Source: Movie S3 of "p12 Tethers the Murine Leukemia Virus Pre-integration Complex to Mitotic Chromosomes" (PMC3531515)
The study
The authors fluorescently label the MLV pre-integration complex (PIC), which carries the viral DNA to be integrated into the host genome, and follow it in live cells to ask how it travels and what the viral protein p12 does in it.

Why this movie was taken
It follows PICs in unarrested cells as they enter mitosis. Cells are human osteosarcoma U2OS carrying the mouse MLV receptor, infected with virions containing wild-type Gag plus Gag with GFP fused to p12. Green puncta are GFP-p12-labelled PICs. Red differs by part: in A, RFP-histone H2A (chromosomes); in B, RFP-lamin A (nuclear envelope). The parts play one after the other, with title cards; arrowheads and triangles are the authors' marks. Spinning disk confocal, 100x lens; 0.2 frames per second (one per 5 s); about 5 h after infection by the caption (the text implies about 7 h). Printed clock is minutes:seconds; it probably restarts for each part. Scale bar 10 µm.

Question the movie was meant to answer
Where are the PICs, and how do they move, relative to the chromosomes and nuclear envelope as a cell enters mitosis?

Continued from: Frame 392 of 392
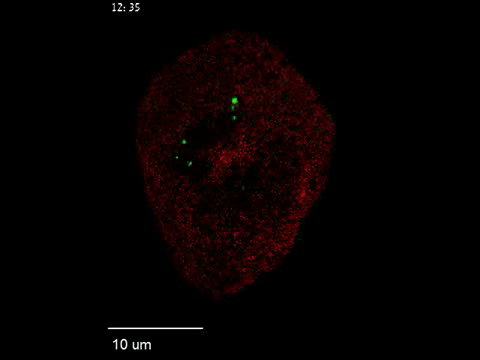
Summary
MLV PICs appear to wait outside the nucleus until mitosis opens it, then stay with chromosomes. In the RFP-H2A cell (part A), chromatin condensed through prophase from 00:00 to about 07:50 while its territory slowly contracted. GFP-p12 puncta moved around its edge in short runs and reversals, as microtubule motors on PICs or on endosomes carrying them could produce; contacts were brief, the longest about 25 s on one chromosome tip (06:30–06:55). From 08:00 one punctum held a chromosome tip and moved with it through at least 09:45, and others joined further chromosomes, including a bright one on the isolated rod from 08:40 to 09:00. Chromosomes were then rearranging, probably in early prometaphase.

In the RFP-lamin A cell (part B), the rim was continuous at 00:00 and PICs lay on its cytoplasmic side, some in a deep pocket. Folds fragmented by 01:35, the wall facing the cleft parted from 02:00, gaps in the upper rim were clear by 02:25, and lamin A dispersed into the cytoplasm. Puncta appeared inside during this opening, stayed within the former nuclear territory and drifted slowly inward. At the end (12:35) two groups of three bordered one dark zone that is probably chromosomes. Neither cell reached a visible metaphase plate.

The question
The movie answers the question partly. Before breakdown, PICs lie mostly outside the chromatin (frames 31–145) and outside the lamin rim (frame 208), moving fast and intermittently; the few seen over the nuclear interior did not stay. In part B puncta are inside the upper lobe from 01:25–01:35 and again from 02:00, as folds and the cleft wall break but before gaps in the nearby rim are clear (frames 231–280); no crossing was caught. In part A, frames 155–174 show PICs staying on labelled chromosomes while another particle moves freely, but breach there is only inferred. Frames 329–392 show slow, partly coordinated drift beside unlabelled, presumed chromosomes. No cell carries both markers, single planes leave depth uncertain, and metaphase and segregation are missing. This movie has no p12 mutant. In the study's other movies, roughly 60% of wild-type puncta overlap chromatin in a mitotic cell, none in an interphase cell, and about 10% in mitotic cells with a p12 mutant. That supports p12-dependent tethering, and later work found that p12 binds nucleosomes directly [PMC6021111].

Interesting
First, the brightest GFP-p12 body in part B sits in a deep nuclear pocket at 00:00, and a large cluster lies beside the nucleus in part A. Both fade in place, by 01:35 and by about 05:00, without a clear source of the PICs that later enter. Dynein may gather PICs at the centrosome, placing them where the envelope opens. Trapped endosomes are a strong alternative, since fast-running GFP-p12 particles have been found inside endosomes [PMC4650138]. I have low confidence in the centrosome idea. Labelling centrosomes and endosomes, and inhibiting dynein, would test it.

Second, PICs in part B end in two groups, and the left three move about 1 µm together. They may share one chromosome or arrive as a cluster, which could bias where they integrate. I am moderately sure of the co-movement, but not of its cause. Three-dimensional imaging with labelled chromosomes and viral DNA would separate these.

Third, lamin A haze persists as a bar between the dark zones to the end, after most of the rim is gone. It may be a lamin pool around the forming spindle, or simply soluble lamin where chromosomes are absent. My confidence is low. Tubulin labelling, photobleaching and an inert fluorescent protein as control would distinguish them.

